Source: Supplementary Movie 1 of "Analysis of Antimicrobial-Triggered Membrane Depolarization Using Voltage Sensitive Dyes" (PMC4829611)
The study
A methods paper that sets out assays for measuring the membrane potential of living bacteria, in cell suspensions and in single cells, using fluorescent voltage-sensitive dyes and protein localization.

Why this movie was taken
To try a voltage-sensitive dye in long time-lapse microscopy. Wild-type Bacillus subtilis 168 is filmed on solid, chemically defined medium containing 10 µM DiBAC4(3); no antimicrobial is mentioned for this movie. Left panel: phase contrast. Right panel: DiBAC4(3) fluorescence of the same field. The dye is an anion that is kept out of well-polarized cells and enters depolarized cells, staining their membranes, so brighter means lower membrane potential. One frame every 5 min; the printed clock (hours:minutes) runs from 00:00 to 17:25. No scale bar is visible in the frames provided. It is not stated whether the fluorescence contrast is constant throughout.

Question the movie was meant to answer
How does the dye signal of individual cells and of the whole group behave over the recording, and how does it relate to what the cells are doing in phase contrast?

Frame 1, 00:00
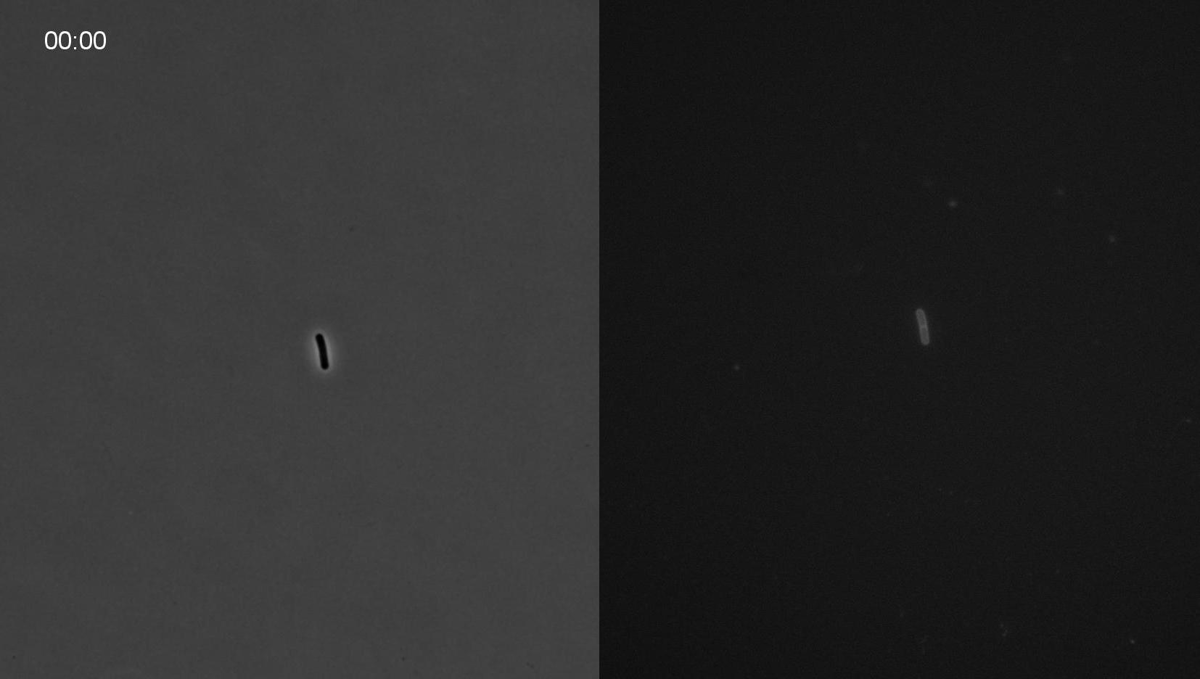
A single Bacillus subtilis rod sits alone on the medium, the potential founder of whatever population follows. A growing cell of this species pumps protons outward through its respiratory chain, which leaves the cytoplasm electrically negative. That potential, together with the pH gradient, drives ATP synthesis and transport, and in other work it also keeps division proteins such as MinD at the membrane. DiBAC4(3) reads it indirectly: the anionic dye is repelled by the negative interior and stains membranes once polarization falls. With no antimicrobial mentioned, the experiment asks how polarization varies as cells live, grow and possibly exhaust their medium over many hours.

The rod is uniformly dark in phase contrast, so its cytoplasm is dense and it shows no sign of lysis. DiBAC4(3) labels it weakly but above background, along the envelope and in a band across midcell. That band is probably a division septum, where two membranes lie close together and hold more dye, rather than a locally depolarized patch. The cell is therefore probably already partitioned into two sister compartments, which look equally stained. The faint overall signal fits a largely polarized cell with some dye uptake, but one frame without a depolarized reference cannot fix its potential, nor show that it is growing.

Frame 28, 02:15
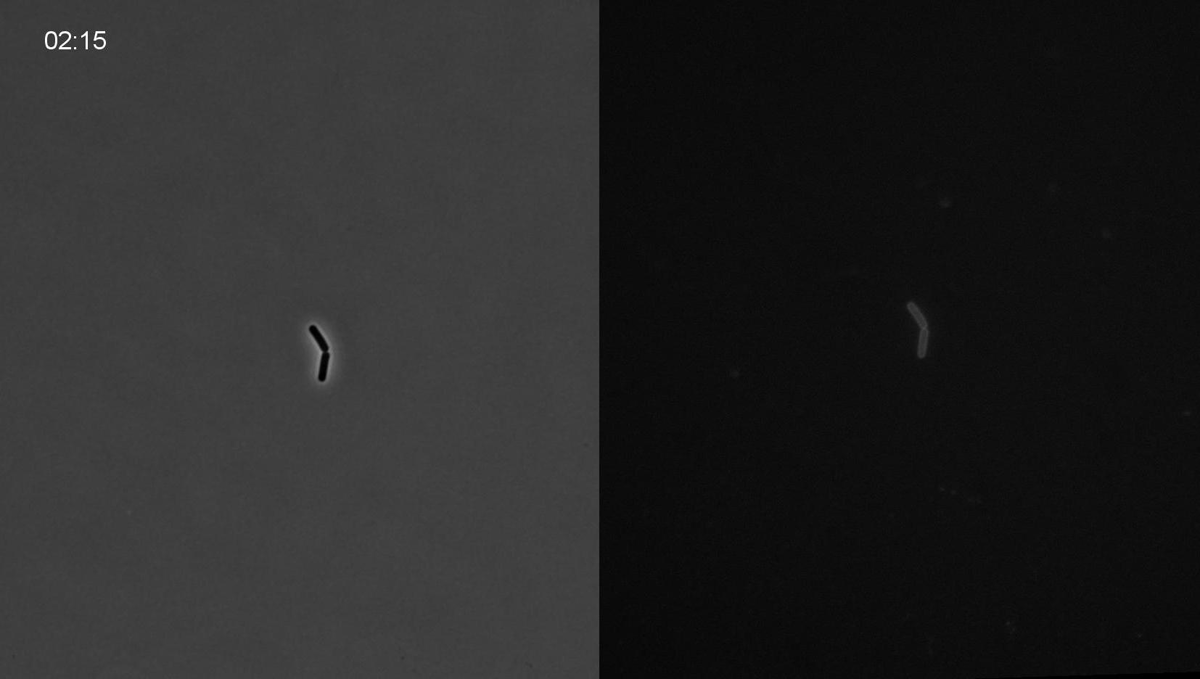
The founder has left a slow start and is growing and dividing. It barely lengthens during the first 45 minutes, then speeds up, and the pair is now roughly 1.6 times the original length. This looks like a lag while the cell adapts to the medium. The persistent DiBAC4(3) band at midcell supports the septum reading. By 01:50 the rod bends there, and by 02:15 the sisters meet at a sharp angle with a notch between them and no distinct band. Autolysins are probably splitting the shared septal wall into two new poles, leaving a flexible hinge, while elongation pushes the sisters out of line.

DiBAC4(3) staining is strongest around 00:20, then weakens in both sisters as growth accelerates. That fits recovering polarization and dye exclusion, but the surrounding background dims too, so bleaching, dye loss or illumination could contribute, and focus may affect the early peak. The sisters remain similarly faint, with no sign that division depolarizes either one.

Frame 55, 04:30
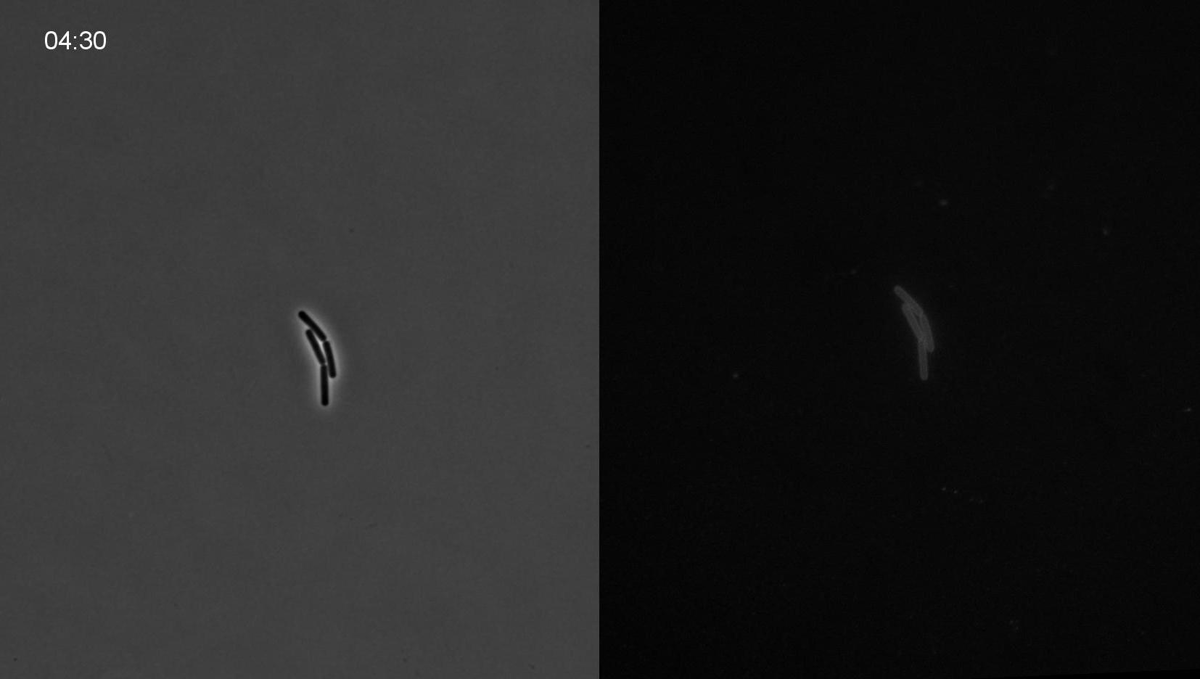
The two sisters complete another division cycle, giving four cells whose combined length is roughly two and a half times that at 02:15. Doubling averages about 1.7 hours over this interval and quickens to about 1.5 hours in the last hour, so the family is still leaving its lag behind. A DiBAC4(3) band crosses the middle of one sister by 03:20 and of the other by 03:45, so their divisions are slightly staggered. By 04:30 phase contrast shows gaps there and the bands have faded. This repeated sequence strengthens the septum reading: FtsZ-guided synthesis probably builds the cross-wall, whose paired membranes hold extra dye until autolysins split it.

Between 03:20 and 03:45 the older junction gives way and the sisters slide past each other, so their inner halves lie side by side. Continued elongation probably drives this, with surface forces holding the cells together.

All four cells stay faintly and similarly stained, with only their envelopes outlined. Steady growth with low dye uptake fits maintained polarization, and the bright septa need not mean local depolarization.

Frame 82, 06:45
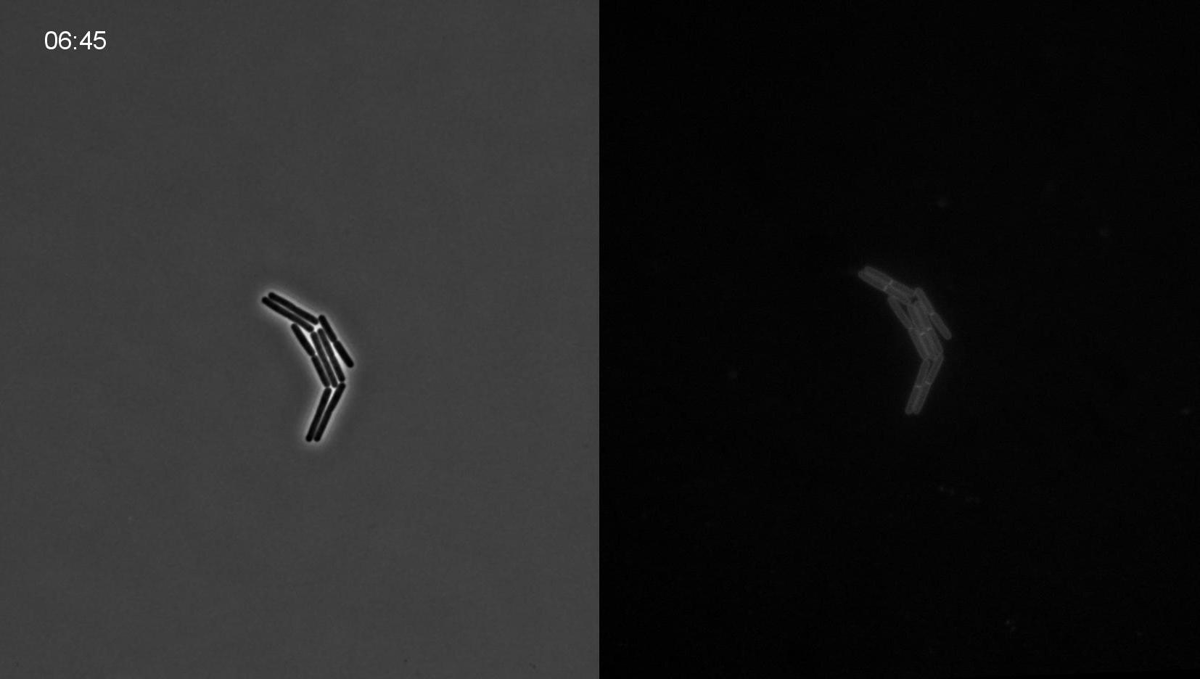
The microcolony now reaches its full pace. The four cells become about eight rods, and their combined length roughly triples, implying a doubling time near 1.4 hours.

DiBAC4(3) bands cross the midcells of all four cells by about 05:00. Those cells have separated into daughters by 05:45 to 06:00, and new bands mark many of the daughters from about 06:10. The repeat after little more than an hour fits septation keeping pace with elongation, with a new septum begun soon after the old one splits.

Elongation also folds the family. By 05:15 the cells form two side-by-side pairs meeting at an elbow. The lower pair splays apart by 06:00, then between 06:00 and 06:20 a rod swings free past the elbow and settles alongside its relatives by 06:45. Growth stress probably builds until weakened septal wall gives way, while adhesion or capillary forces realign the cells.

No cell brightens above its siblings, so dye exclusion appears to hold across the family, even in dividing cells and as junctions break.

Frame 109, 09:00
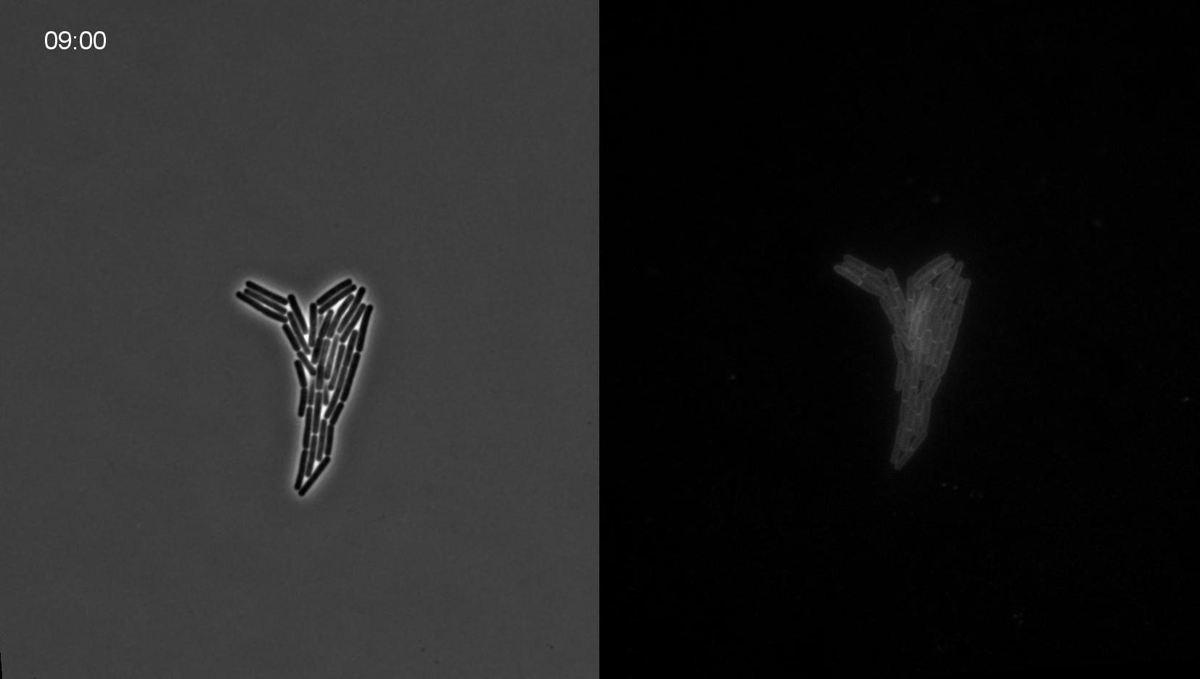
The family keeps growing fast: combined cell length rises roughly two-and-a-half- to threefold, and the eight or so rods become some thirty to forty shorter cells. DiBAC4(3) bands keep appearing across midcells, so septation still keeps pace with elongation.

Growth also buckles the colony. The elbow sharpens to nearly a right angle by 07:30, and between 07:50 and 08:15 the cells bridging it fold inward, leaving a Y. Sisters still joined end to end probably compress one another as they lengthen, until a weakened junction bends.

At the fork this squeeze starts to push rods over one another. From about 08:40 a few rods there look brighter in DiBAC4(3), and by 09:00 phase contrast shows rods crossing at the same place, with darker patches where two bodies overlap. Two stacked cells put twice the membrane in the light path, so overlap explains this first bright patch better than depolarization does, though a small fall in potential cannot be excluded. In E. coli microcolonies under agarose, mechanical compression likewise starts a second layer near the colony's centre (PMC4208374). The arms and tail, still one layer, stay dim, and no cell is obviously lysing.

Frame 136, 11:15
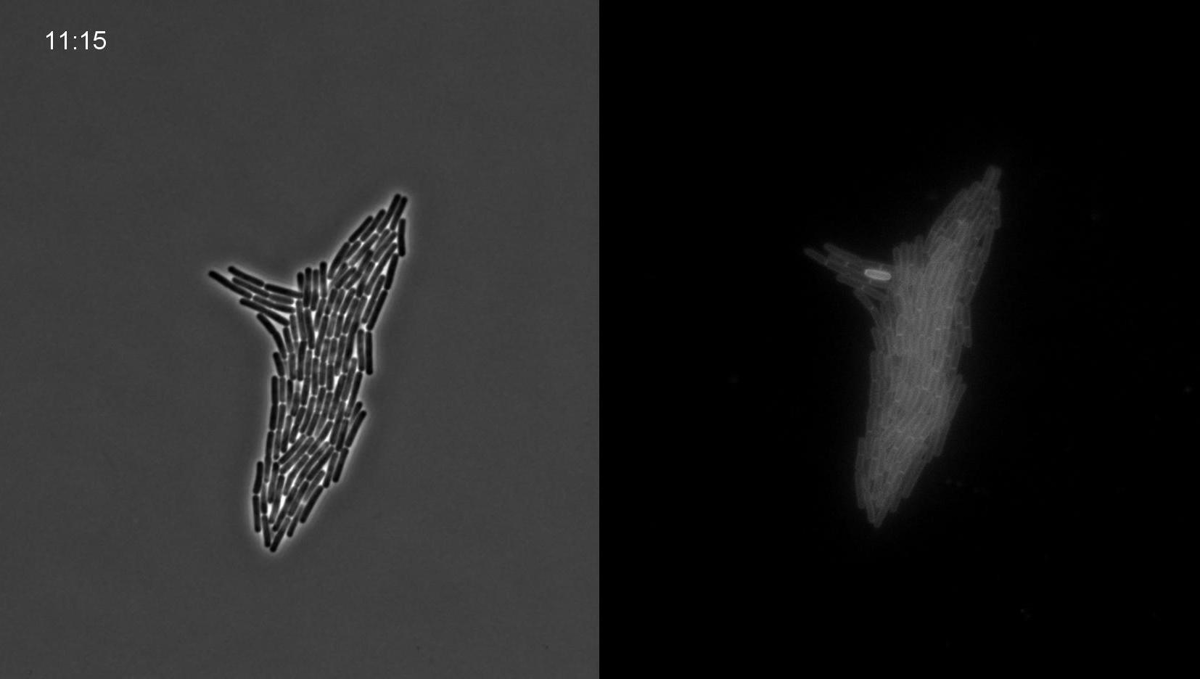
One cell now appears to lose its polarization while its relatives keep multiplying. At the base of the side arm, a short rod indistinguishable from its neighbours at 10:30 stands out in DiBAC4(3) by 10:50 and brightens further by 11:15. Dye marks its whole envelope and interior, unlike a septal band, and the rod does not noticeably lengthen. Touching cells stay dim, so the cause is probably internal: membrane damage, a failed wall or prophage induction are possibilities. It keeps its rod shape and remains as dark as its neighbours in phase contrast, so depolarization seems to precede any loss of cell contents.

Elsewhere the colony grows roughly two-and-a-half-fold, and septa keep forming. The tail kinks between 09:45 and 10:10, then its cells realign with the trunk as growth packs it.

The bright fork patch spreads through the trunk as a second layer of cells. Its edges follow the outlines of rods, phase contrast shows bodies crossing beneath or above each other, and signal falls into two groups, the brighter not quite twice the dimmer, as expected for two cells against one. The one-layer arm stays unchanged. Stacking, plus light spread from neighbours, therefore explains most of this rise without any shared depolarization.

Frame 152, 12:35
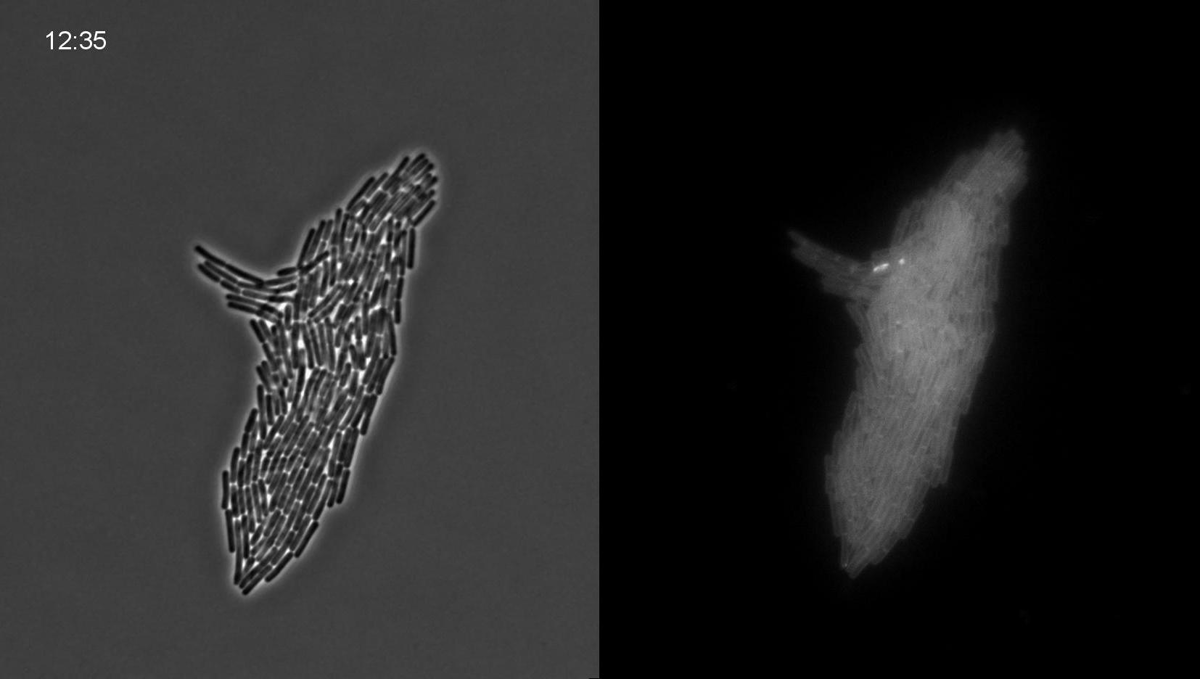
The depolarized rod empties and finally collapses, while its relatives keep growing. From 11:15 to 12:25 it neither elongates nor divides, and DiBAC4(3) climbs throughout it. From about 11:30 to 11:40 it begins to pale in phase contrast, and by 12:15 it is much paler than its neighbours and narrower, so it is probably leaking cytoplasm. An intense spot sits at its outer pole from 11:40 to 11:55, just as the paling sets in, perhaps membrane folding or detaching where the wall has failed. Growing neighbours swing the remaining ghost around passively. Between 12:25 and 12:30 it gives way to separate spots, probably membrane remnants. Depolarization therefore comes first, loss of contents begins nearly an hour later, and the envelope collapses after about an hour and three quarters. Touching cells stay dim, so the failure does not visibly spread.

The colony expands roughly 1.6- to 1.7-fold in 80 minutes, near its earlier pace. DiBAC4(3) strengthens in the broad trunk and patches near the fork become brighter still, with overlapping outlines, while the one-layer arm stays dim. Cells stacked two or perhaps three deep would account for this, though mild interior depolarization cannot be excluded.

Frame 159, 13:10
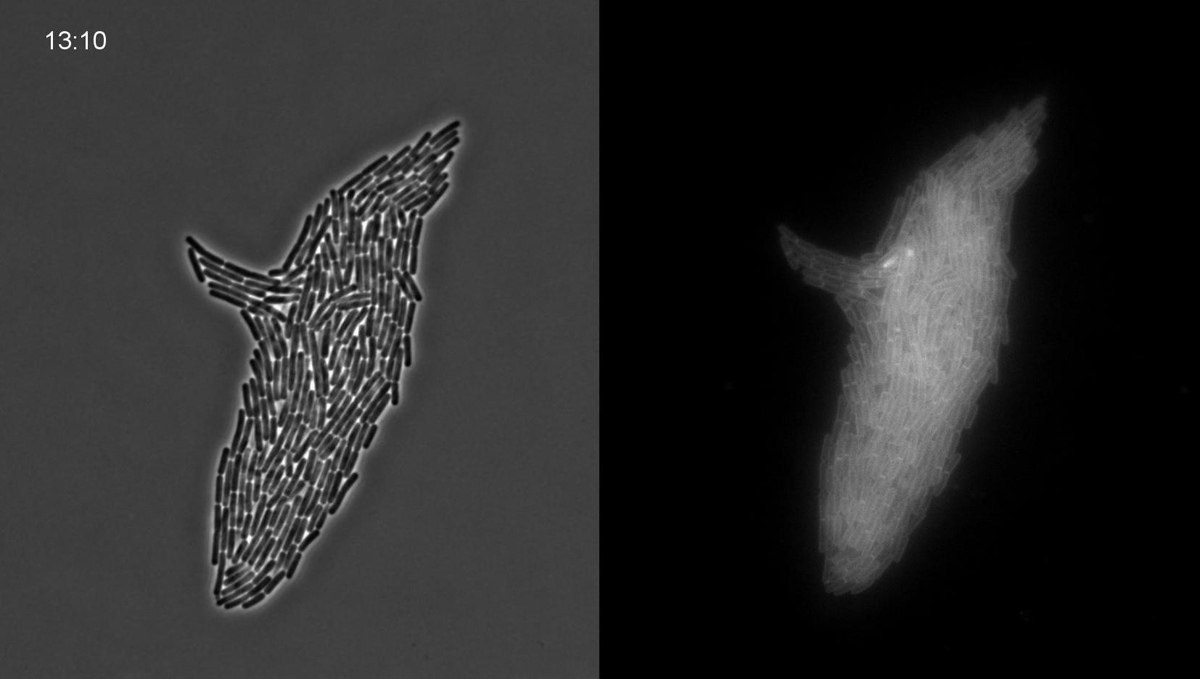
The microcolony keeps growing near its earlier pace, expanding roughly 1.25- to 1.3-fold in 35 minutes, so nutrients and energy supply still seem adequate. Elongation inside the packed trunk is probably meeting resistance from surrounding cells: below the fork, a group of rods turns across the trunk's long axis, and rods at the lower tip swing sideways, blunting it. The upper end instead lengthens outward into open medium.

DiBAC4(3) signal climbs through the trunk and down to the lower end, by about a quarter in its interior, while the arm and upper tip stay dimmer. The brightest patches have edges that follow groups of rods, so growth is probably pushing more cells into a second or third layer instead of outward. Interior rods still show outlined envelopes and septa, without the filled staining of the dead cell, and they keep growing. Because the one-layer arm does not brighten over the same time, a colony-wide fall in polarization is unlikely, although one confined to the deep interior cannot be excluded.

The lysed cell's remnants persist as two spots that lose contrast, probably as dye or membrane disperses. Their neighbours do not brighten similarly.

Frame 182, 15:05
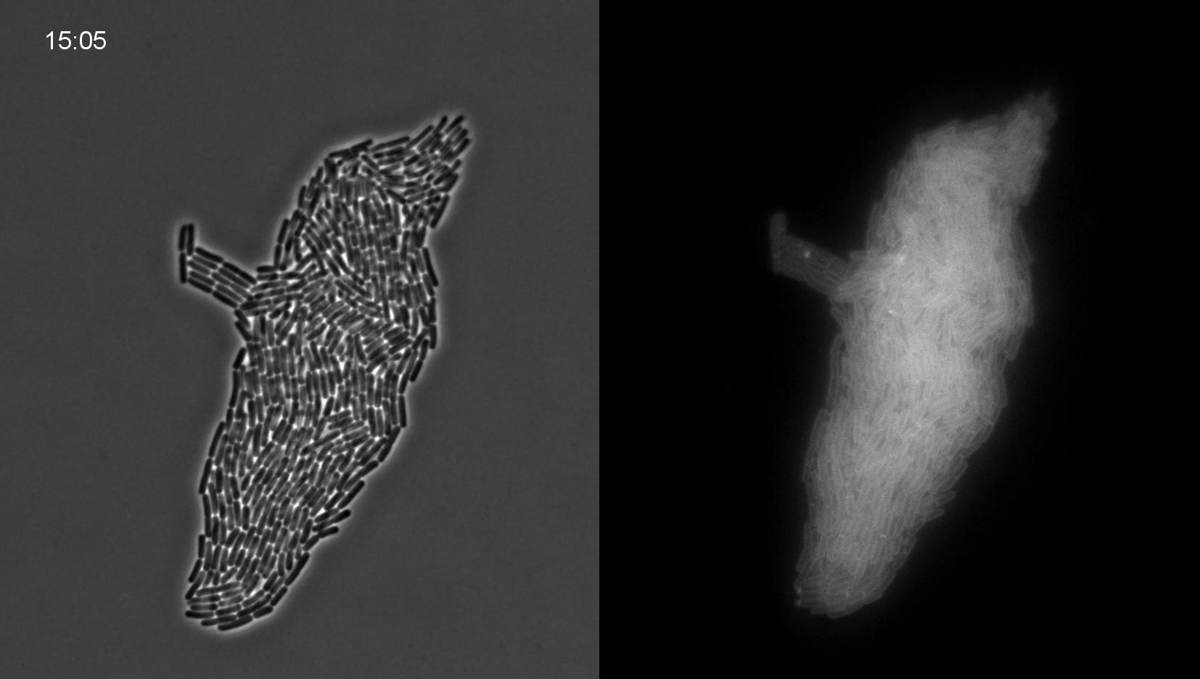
The cells stop growing fast almost at once. Colony area slows between about 13:15 and 13:35, and by 14:00 it grows at about a quarter of its earlier rate, rising only 1.3-fold over the whole interval. Stacking could hide growth in the trunk, but the same pause shows in the one-layer arm: outer rods that lengthened about 40% in the 40 minutes before 13:05 then divide and lengthen only 15 to 20% between 13:50 and 15:05. Division has outrun elongation and leaves short daughters. The sudden, shared pause suggests that a preferred nutrient has run out and cells are switching metabolism; oxygen limits or accumulated light or dye stress are possible too.

Residual growth still reshapes the trunk. Rods turn crosswise near the fork, and both flanks bulge outward. By 14:10 the arm's tip has folded at a cell junction into a sharp elbow.

DiBAC4(3) signal in the trunk rises until about 13:25, then holds nearly level through the pause, and the arm stays dim. Cells that nearly cease elongating thus keep excluding the dye. One dye-rich bar across an arm cell, visible since about 13:40, outlasts the ordinary septa around it, perhaps a septum that does not split. The lysed cell's remnants fade.

